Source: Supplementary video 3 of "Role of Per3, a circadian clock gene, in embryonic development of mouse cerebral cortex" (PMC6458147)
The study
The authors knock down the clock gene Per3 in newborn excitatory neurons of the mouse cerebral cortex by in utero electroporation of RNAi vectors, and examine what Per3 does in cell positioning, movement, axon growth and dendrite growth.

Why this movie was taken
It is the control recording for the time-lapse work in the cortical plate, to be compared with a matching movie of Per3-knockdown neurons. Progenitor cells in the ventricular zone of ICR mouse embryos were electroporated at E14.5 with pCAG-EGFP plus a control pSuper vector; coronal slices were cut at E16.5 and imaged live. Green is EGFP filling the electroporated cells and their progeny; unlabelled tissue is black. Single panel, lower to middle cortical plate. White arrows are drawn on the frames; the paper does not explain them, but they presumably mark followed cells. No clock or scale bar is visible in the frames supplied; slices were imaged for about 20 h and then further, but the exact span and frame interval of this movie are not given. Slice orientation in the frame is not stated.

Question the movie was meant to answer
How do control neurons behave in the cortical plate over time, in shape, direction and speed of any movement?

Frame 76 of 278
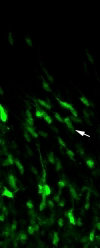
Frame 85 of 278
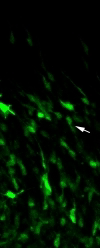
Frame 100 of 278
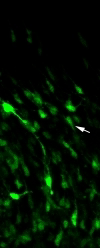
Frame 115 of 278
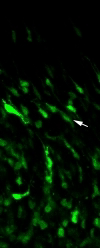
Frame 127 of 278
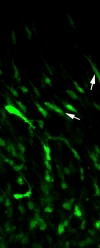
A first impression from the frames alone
Apparent polarity inversion in the cortical plate: a dominant deep-directed process is replaced by paired pia-directed processes. The frames show a smooth body becoming spiky without direction (79-94), then growing one long deep-directed process with an expanded, frayed tip (100-127). That process forks and shortens (133-157) while two pia-facing prongs thicken at a shared base, and the soma then slides toward the presumed pia and out of view (164-196). It is known that multipolar-to-bipolar conversion mostly happens below the plate, so a control cell doing this among already bipolar neighbours is unusual. I infer either late repolarisation, with the deep process being an axon or trailing process carrying a growth cone, or a cell of another type or highly expressing state. Rotation through the focal plane could explain part of it.

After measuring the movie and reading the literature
Bright cortical cell swaps its dominant process direction
In a living slice of embryonic mouse cortex, one very bright control cell first stretches an arm toward the deep layers, then arms toward the surface, and later shows a deep arm again, which looks like the known restless many-armed stage before radial migration more than a new kind of polarity flip.

First the limits: the tests that would settle this, a z-stack, a plate boundary and markers for neuron, glia and axon, cannot be run on this movie, and the clean sequence rests on one cell.

A very bright EGFP cell enters the left margin of the control movie at about file frame 70, looks round and then spiky, and by frame 100 carries one long process toward the deep side, with a frayed and forked tip at frames 115-125. From frame 130 this process shortens while prongs facing the presumed pia lengthen, and the soma then moves up and left along the tilt of neighbouring leading processes. Deep reach falls from 20-29 px (frames 100-124) to 8-10 px (frames 154-166); pia reach rises from 6-10 px to 20-21 px (frames 145-154). Drift is far smaller, and the soma border stays equally sharp. So the change is real in the image plane.

Several measurements speak against calling it an inversion. Short pia-facing prongs exist during the deep phase. The soma then lies 4-9 px from the field edge, so part of the pia side is cropped. A dim halo around the cell changes too. And a deep-facing process reappears at frames 190-241. The movie also holds only 56 different images.

It is not unique. A second bright cell in the field goes from sideways to upward to spiky, and one in control video 1 shifts from deep- to pia-dominant and swings again. A screen of bright tracks flags deep-to-pia changes in 11 of 28 in video 1 and 5 of 32 in knockdown video 2, with reverse changes in 5 and 3. These are upper bounds: on viewing, many hits are touching neighbours and none is as clean. Video 4 is too dim to test.

The simplest account is the known multipolar stage, in which processes extend and retract, one may elongate first, and others become pia-directed leading processes; alternating neurite growth is reported in E15.5 slices. The fit is imperfect: the deep process was not kept. The source paper reports multipolar-to-bipolar change in the upper intermediate zone and calls video 3 typical radial migration, without showing this cell; Fig. 2c shows only fixed knockdown cells.

A glial progenitor and rotation or cropping remain about 15% each. True late repolarisation inside the plate is about one in ten or less.

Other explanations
1. Non-neuronal cell such as an astrocyte or oligodendrocyte-lineage progenitor (about 15%). For: very bright, in-and-out path; PMC9630450 shows erratic VZ-derived astrocyte progenitors in IZ and CP after CAG-EGFP at E15. Against: slow, no division seen. Untested: no marker.
2. Rotation, focus change or edge cropping as the main cause (about 15%; contributes in part). For: early short pia prongs, edge crop, changing dim halo. Against: steady soma-border gradient and gradual, reciprocal change. A z-stack is needed and not available.
3. True late inversion of an already bipolar neuron inside the cortical plate (about 10%). For: neighbours are bipolar. Against: the cell enters round and spiky, was never seen as a bipolar migrating cell, and a deep process returns.
4. Drift, splicing or repeated frames: rejected.

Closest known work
Nearest: PMC4389351 (opened), review citing Hatanaka and Yamauchi 2013 (original not opened). Same: one long process first, pia-directed leading processes later. Different: there the process is tangential, in the IZ, and persists as the axon.
PMC4231986 (opened) and PMC5472699 (opened): multipolar cells extend and retract processes in many directions, then repolarise to the pia, in the IZ.
PMC13538037 (opened): alternating neurite extension and retraction in E15.5 slices.
PMC9630450 (opened): erratic astrocyte progenitors; identity rival.
Left as new: one cropped example of a deep-to-pia swap with a later return of a deep process, at an unmarked level.

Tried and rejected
Is video 3 a crop of video 1, which would reveal the hidden side? Best match 0.54 over the scales tried, against 0.85 for a one-image-lag control (but only 0.40 at eight images in an earlier control), so no match was found, not excluded. Brightened display found short prongs and dim haze only. Drift rejected (artificial shift recovered). The automated screen cannot give a rate: neighbours merge, only 2 tracks in video 3 and 0-1 in video 4. No firm time scale: videos 1 and 2 run at 15 min per frame, video 3 has no clock.

